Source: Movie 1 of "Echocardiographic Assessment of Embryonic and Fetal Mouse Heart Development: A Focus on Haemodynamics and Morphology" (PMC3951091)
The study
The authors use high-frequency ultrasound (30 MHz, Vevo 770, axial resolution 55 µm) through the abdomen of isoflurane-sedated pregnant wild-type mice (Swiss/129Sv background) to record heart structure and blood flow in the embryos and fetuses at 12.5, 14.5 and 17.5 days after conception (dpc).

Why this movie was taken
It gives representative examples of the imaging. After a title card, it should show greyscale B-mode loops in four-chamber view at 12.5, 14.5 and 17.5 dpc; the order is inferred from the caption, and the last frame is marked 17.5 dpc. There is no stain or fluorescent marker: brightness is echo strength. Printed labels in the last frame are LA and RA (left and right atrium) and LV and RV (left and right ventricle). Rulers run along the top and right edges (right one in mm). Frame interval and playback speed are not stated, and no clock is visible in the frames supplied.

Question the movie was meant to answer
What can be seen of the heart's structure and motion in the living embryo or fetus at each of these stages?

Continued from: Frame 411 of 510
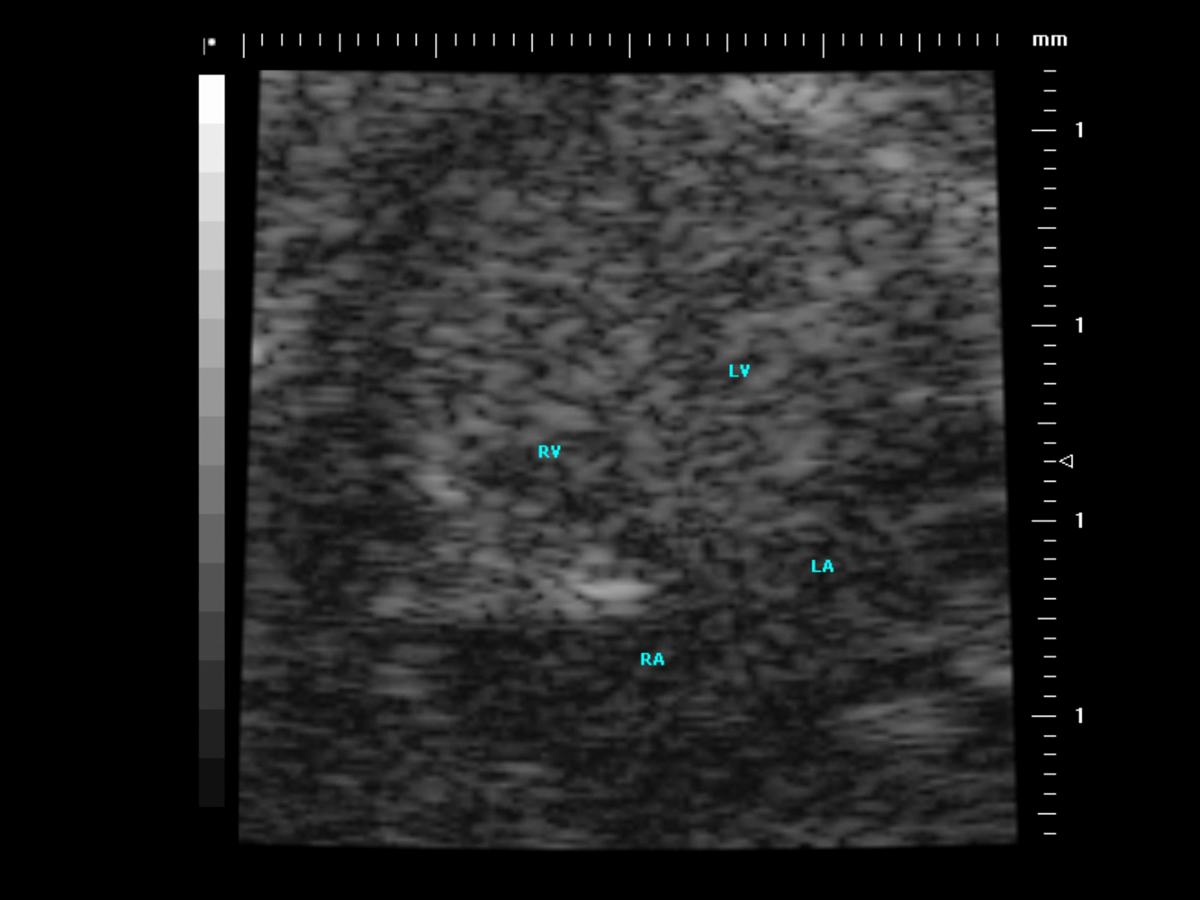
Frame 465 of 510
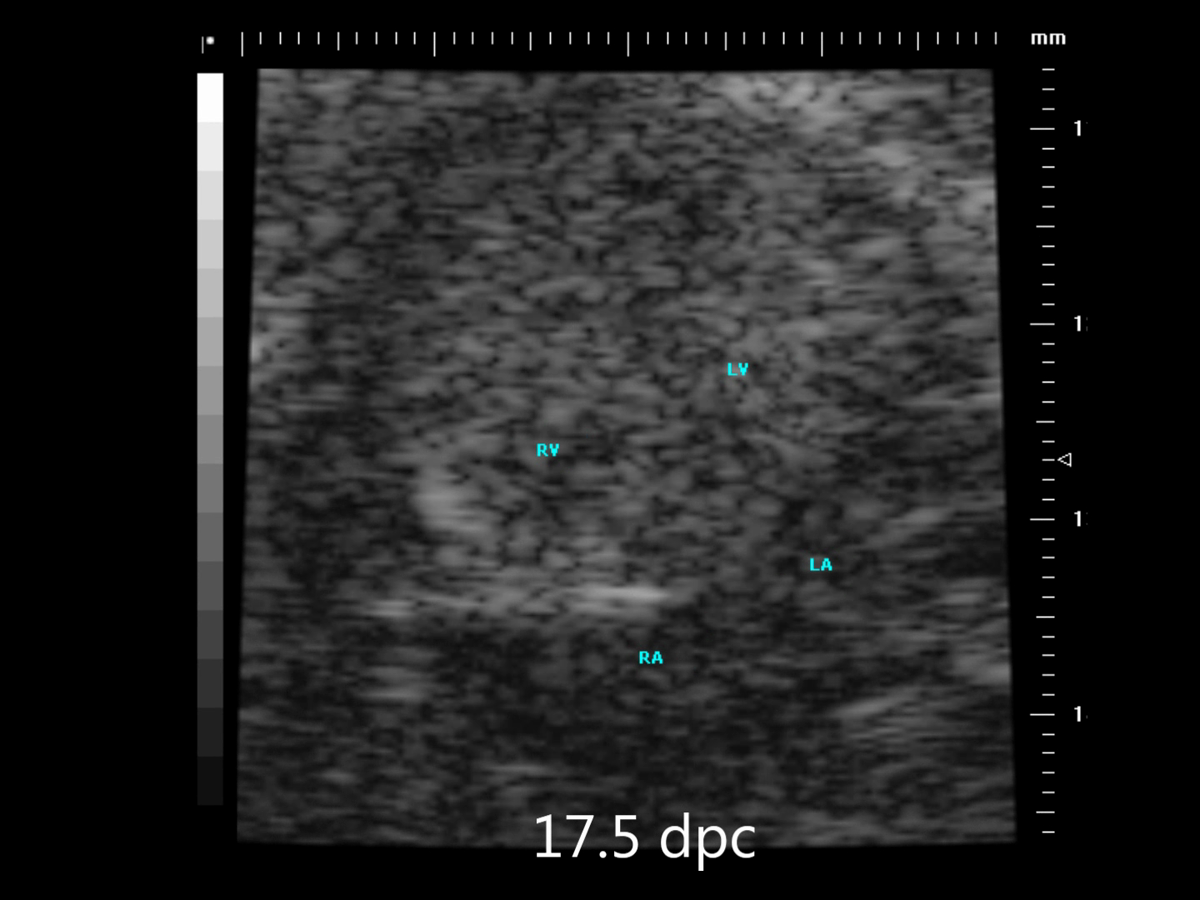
The 17.5 dpc heart, its age now confirmed by the printed label, is beating and is now near ventricular filling. The strong echo at the right atrioventricular junction moves toward the ventricle and back by about 0.2 mm, well above the 55 µm axial resolution, in two cycles about 32 frames apart. In each contracted state, the echo along the right ventricle's outer wall also shifts inward by about 0.2 mm, and spots beside the left ventricle brighten. Now the junction lies nearer the right atrium, the right wall is farther out and the left spots have faded.

This pairing fits muscle shortening along the ventricle's length and narrowing its chamber, then relaxing. It supports the earlier reading of the right ventricular border. The first junctional return happened while the chest-wall echo stayed nearly still, so breathing cannot explain it. Midway through the interval the chest wall did shift by 0.1-0.2 mm, probably with maternal breathing, and this adds to the second contraction's larger junctional movement.

The junctional excursion is smaller than at 14.5 dpc, but different planes and sampled phases prevent reading this as weaker contraction. Valve leaflets, septum and atrial emptying remain unresolved.

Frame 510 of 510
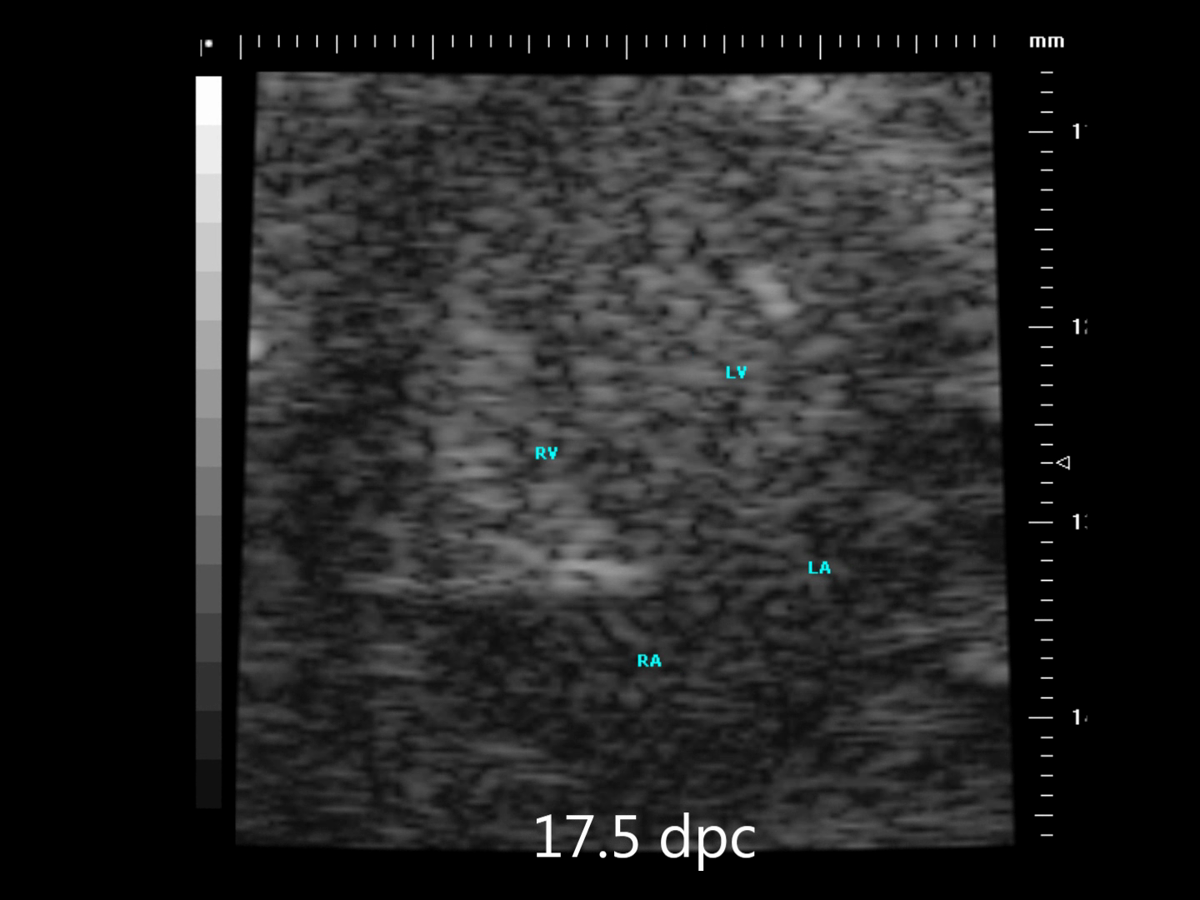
The 17.5 dpc heart is again near ventricular contraction, after contracting and refilling once more in between. The right atrioventricular junction has moved about 0.15 mm toward the ventricle from its previous position, and the echo along the right ventricle's outer wall has shifted inward and toward the apex, while the chest-wall echo lies close to its earlier position. These changes recur together about every 31 frames, and the dark zone outside the right ventricle broadens at each contraction. The contraction in between ran its course while the chest wall stayed nearly still, which confirms a heartbeat rather than breathing. During the refill that followed, the chest wall shifted by 0.1-0.2 mm, about 55 frames after its previous shift, probably another maternal breath; the junction then returned less far toward the atrium. Shortening myocardium probably draws the junction apexward and makes room for atrial filling, as suggested at 14.5 dpc.

The spot beside the left ventricle is bright again, as in the preceding contraction; wall or papillary muscle may turn to face the beam or enter the plane, so its brightness does not measure force.

Across the three fetuses, wall and junction motion is readable, but septal closure, leaflet opening and shunt flow are not, and the heart rates remain unknown.

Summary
The fetal mouse heart pumps while its septa, valves and walls mature, sending blood through parallel circuits to body and placenta. After the title (frame 85), the movie samples three fetuses, so it does not follow one heart's growth. At 12.5 dpc (frames 211-310), the right atrium swells gradually while the right ventricle narrows and probable pericardial fluid fills the groove between them; the atrium then empties within about three frames and the ventricle refills (frame 265). The cycle repeats every 14-15 frames, and the left side shows a similar exchange by frame 310. At 14.5 dpc (frames 311-410), an echo near the right atrioventricular junction swings 0.4-0.5 mm every 31 frames, apexward as a cleft beside the left ventricle opens (frame 365) and swiftly back at refilling (frame 410). At 17.5 dpc (frames 411-510), the right junction moves about 0.2 mm together with the right ventricular wall, near filling at 465 and contraction at 510. Shortening ventricular muscle probably pulls the junction apexward, making room for atrial filling.

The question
The movie answers partly. A regular beat is visible at all three ages, and is distinct from slower trunk or chest-wall shifts that are probably maternal breaths. At 12.5 dpc, the heart's outline, the notch between the ventricles and alternating atrial and ventricular volume changes can be seen, most clearly on the right (frames 265, 310). At 14.5 dpc, the evidence is the cleft beside the left ventricle and junctional movement (frames 365, 410). At 17.5 dpc, the right junction and right ventricular outer border move together, including while the chest wall is still (frames 465, 510). Chamber positions rest largely on the printed labels. Septal closure, wall thickness, leaflet opening and shunt flow are not resolved. Heart rate cannot be measured without a time scale, though each clip contains roughly two beats per probable maternal breath.

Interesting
First, at 12.5 dpc the right ventricle stays small after contraction and then refills in one fast step as the atrium empties, just before it contracts again. Filling may therefore depend mainly on atrial contraction. The sequence is clear; how much early passive filling merges with that step is a guess. In human fetuses, right-wall motion during atrial contraction is faster than during early filling, a difference that lessens toward term (PMC3751897). Inflow Doppler with an electrical timing signal at each age could test it.

Second, the right junction moves roughly 0.4-0.5 mm at 14.5 dpc but about 0.2 mm at 17.5 dpc. Longitudinal shortening may change with age, but confidence is low because each age has one fetus, planes and sampled phases differ, and several echoes overlap at 14.5 dpc. Time-stamped, plane-matched recordings from many fetuses, normalised to ventricular length, would test it.

Third, the heart is uniformly bright at 12.5 dpc, whereas the right atrial region is dark at 17.5 dpc. Blood echogenicity may fall as enucleated red cells replace nucleated ones, which in mice happens over this period (PMC5507979); confidence is low because gain and shadowing differ. Fixed-gain imaging paired with blood smears, or backscatter from sorted cells at matched haematocrit, could test it.

